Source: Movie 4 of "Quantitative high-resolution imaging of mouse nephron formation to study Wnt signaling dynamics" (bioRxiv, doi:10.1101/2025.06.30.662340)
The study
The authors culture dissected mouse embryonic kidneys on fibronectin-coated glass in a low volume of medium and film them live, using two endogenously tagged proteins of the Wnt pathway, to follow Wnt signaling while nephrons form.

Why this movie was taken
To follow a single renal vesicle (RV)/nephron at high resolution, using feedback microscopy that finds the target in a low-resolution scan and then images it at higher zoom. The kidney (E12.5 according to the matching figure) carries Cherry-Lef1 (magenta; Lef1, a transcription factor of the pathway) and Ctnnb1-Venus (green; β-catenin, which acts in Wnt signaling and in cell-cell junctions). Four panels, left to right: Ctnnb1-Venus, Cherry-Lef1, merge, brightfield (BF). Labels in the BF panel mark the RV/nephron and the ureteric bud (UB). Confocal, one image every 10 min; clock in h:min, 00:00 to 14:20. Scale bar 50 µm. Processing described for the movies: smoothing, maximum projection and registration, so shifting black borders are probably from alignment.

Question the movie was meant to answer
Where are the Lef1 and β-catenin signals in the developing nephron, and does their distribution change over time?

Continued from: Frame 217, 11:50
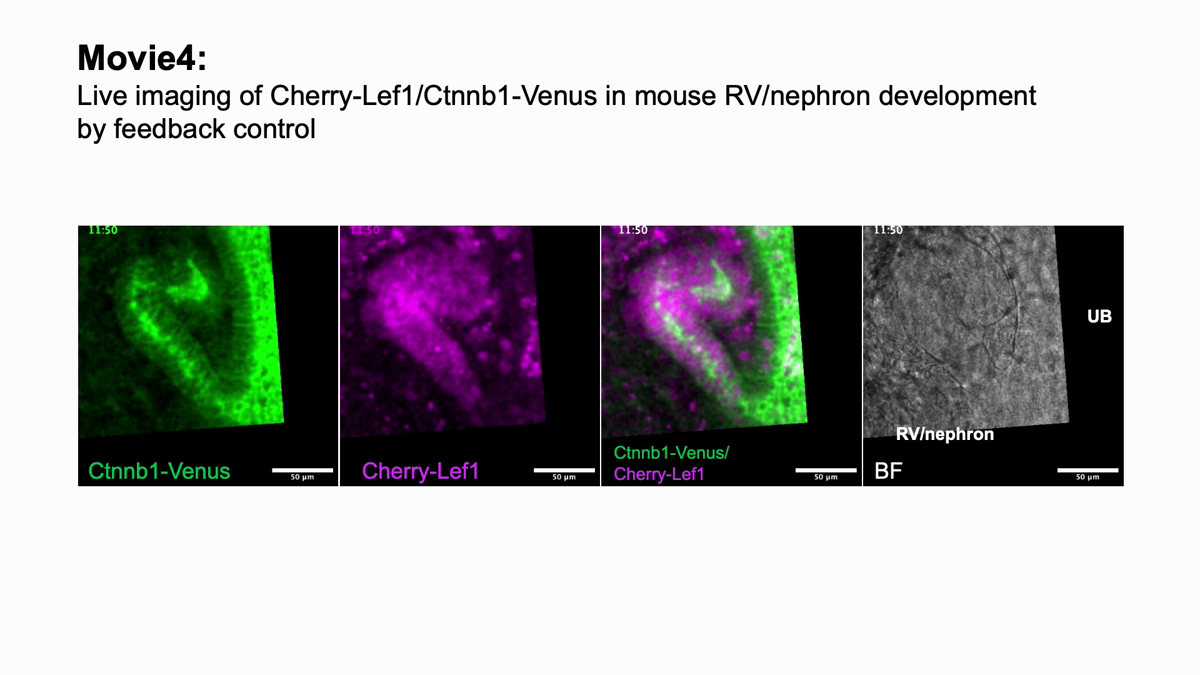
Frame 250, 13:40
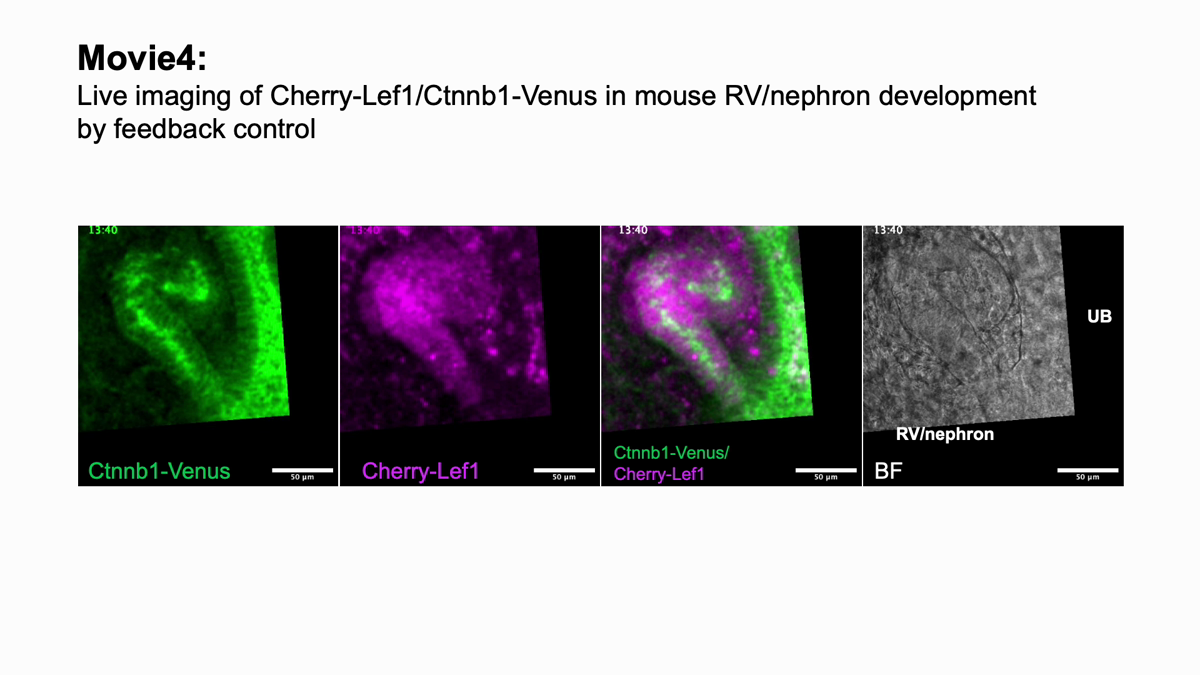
The nephron keeps its bent form over these two hours while its epithelium becomes more continuous. In the limb, the β-catenin core narrows, with cross-striated walls on either side, so the cells probably keep tightening their apical surfaces around a slit-like lumen. Toward the UB the core still fades into a dimmer mesh before reaching the UB's signal. The upper limb's β-catenin arches toward the body, where the V persists with one arm pointing back at the arch. This fits one bent luminal axis forming, although a gap remains. From 13:10, brightfield shows a short dark edge close to that arm, modest support for a small lumen there.

Lef1 remains strongest in the rounded bend where limb meets body, about twice as bright as in the slender stretch beside the UB, and the contrast is steady from 12:00. A thinner wall explains this poorly in a maximum projection, which records the brightest point rather than adding up depth. Lef1 level is probably lower near the junction, though whether Wnt response is lower too is not shown. In other work a TCF/Lef reporter stays highest at the end joined to the UB [PMC4337611], so Lef1 abundance and pathway output may differ here. An open connection to the UB is still not shown.

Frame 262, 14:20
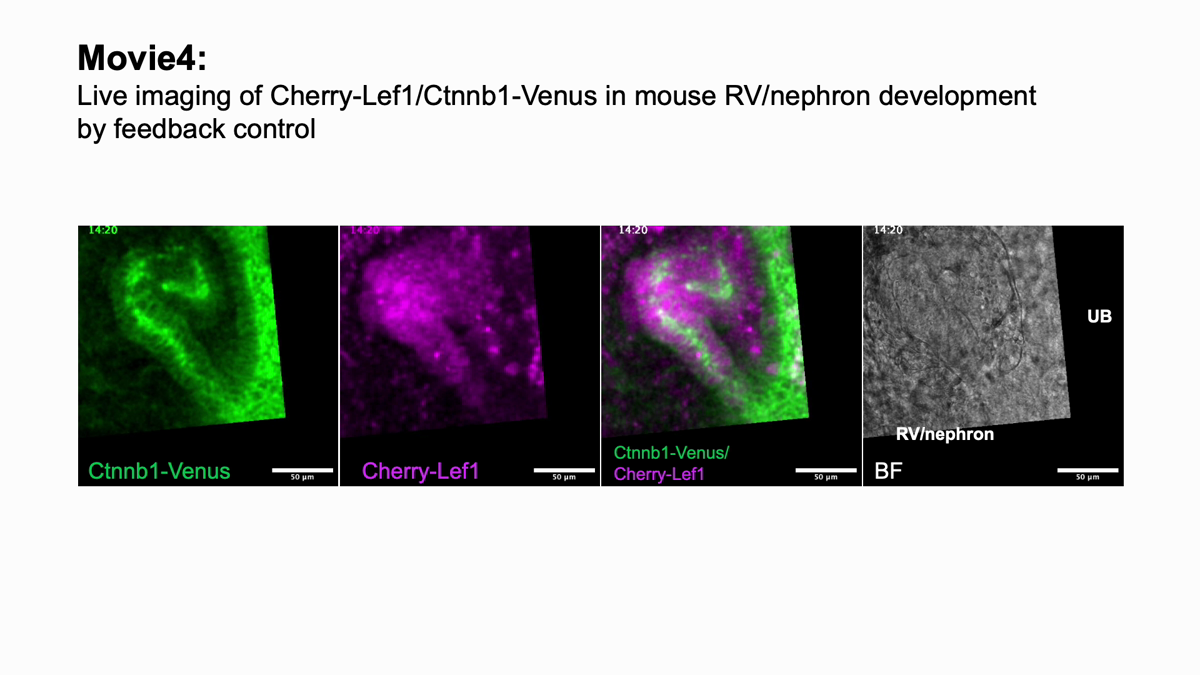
The nephron ends the movie bent and polarised, with little change in shape over these last 40 minutes, as expected if folding takes hours. β-catenin persists as a narrow core with fine striations through the limb walls, so the columnar organisation with apical junctions looks stable. In the body, the β-catenin V persists, and the brightfield edge beside its inner arm stays in place, so a small lumen there remains plausible. A broken line of β-catenin spots arches over the space between the body's signal and the limb's, but the gap is still unresolved.

Lef1 stays strongest in the bend and at about half that level toward the UB, a steady contrast. Over the whole movie the Lef1 peak keeps its place at the limb–body boundary, while the lobe between it and the UB lengthens from about 40 to more than 80 µm. Lef1 there falls by about a third by 07:20 and then levels off, as the bend later brightens. β-catenin condenses from a diffuse mesh into lines. The latter mainly suggests junction assembly; nuclear β-catenin, and hence signaling itself, remains unmeasured. The limb and UB are aligned, but lumen fusion is not shown; in other work a continuous lumen appears only at the S-shaped stage [PMC13370208], later than the form seen here.

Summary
Nephron formation depends on the ureteric bud (UB): from other work, its Wnt9b induces progenitors [PMC3928513], which then become an epithelial vesicle that bends and joins it. At 00:00 this nephron is already a compact, slightly waisted cluster, Lef1-high in the lobe and waist beside the Lef1-poor UB. β-catenin is strong along the UB midline and diffuse in the nephron. By 05:30 the lobe has lengthened into a limb, with the existing notch separating it from the body. From 05:30 to 10:00 the notch deepens from about 12 to over 30 µm into a cleft, consistent with a comma-shaped stage. Two short β-catenin strands mark the body by 07:20 and join at about 08:20–08:40. Between 08:10 and 11:50 the limb's β-catenin mesh condenses into a core line with striated walls, probably apical junctions and lateral membranes of a polarising tubule. By 14:20 the core arches toward a V-shaped signal in the body, and Lef1 is strongest at the bend. The limb meets the UB, but an open shared lumen is never shown. Single-time-point dimming, a step in brightness near 10:10 and cropping affect some comparisons.

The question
The movie answers this partly. Lef1 is concentrated in the nephron and low in UB walls throughout. Its peak stays at the boundary between limb and body, about 40 µm from the UB end at 00:00 and more than 80 µm by 10:10, because the limb lengthens. Lef1 near the UB falls from almost nine-tenths of that peak to about six-tenths by 07:20, then to under half as the bend brightens between 07:30 and about 12:00. This gradient is steady late on, and β-catenin brightens in the same stretch, so depth alone is unlikely to cause it. β-catenin is strong in the UB throughout, brightening gradually to 07:50; in the nephron it changes from a diffuse mesh (00:00–05:30) to strands and core lines (from 07:20). This rearrangement is clear and mainly suggests junction assembly. Nuclear β-catenin is unresolved, so the movie does not establish where or when Wnt signaling changes.

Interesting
First, the body and limb develop separate β-catenin strands by 07:20; the body's two strands join by 08:40 and the limb's arch approaches them by 14:20. The nephron may build apical surfaces at several sites and link them later. I am moderately confident they are separate in this view, less so in three dimensions. Live z-stacks with a ZO-1 reporter, then podocalyxin staining, would test this.

Second, Lef1 weakens in the slender stretch nearest the UB, although the UB is the presumed Wnt source and a TCF/Lef reporter in other work stays highest there [PMC4337611]. Cells there may lower Lef1 as they prepare to connect, or Lef1-high cells may be left behind at the bend as the limb extends. Confidence that the signal falls is moderate to high; confidence in either cause is low. Nuclear segmentation with lineage tracking, normalised to a constitutive nuclear marker, would separate these.

Third, a beaded Cherry line emerges along the UB midline by 01:50 and persists. It stops short of the tip where β-catenin is brightest, which argues against bleed-through. It probably marks luminal debris or autofluorescence; I am fairly confident it is not nuclear Lef1. Untagged kidneys imaged identically, with Lef1 antibody and apical staining, would show its origin.

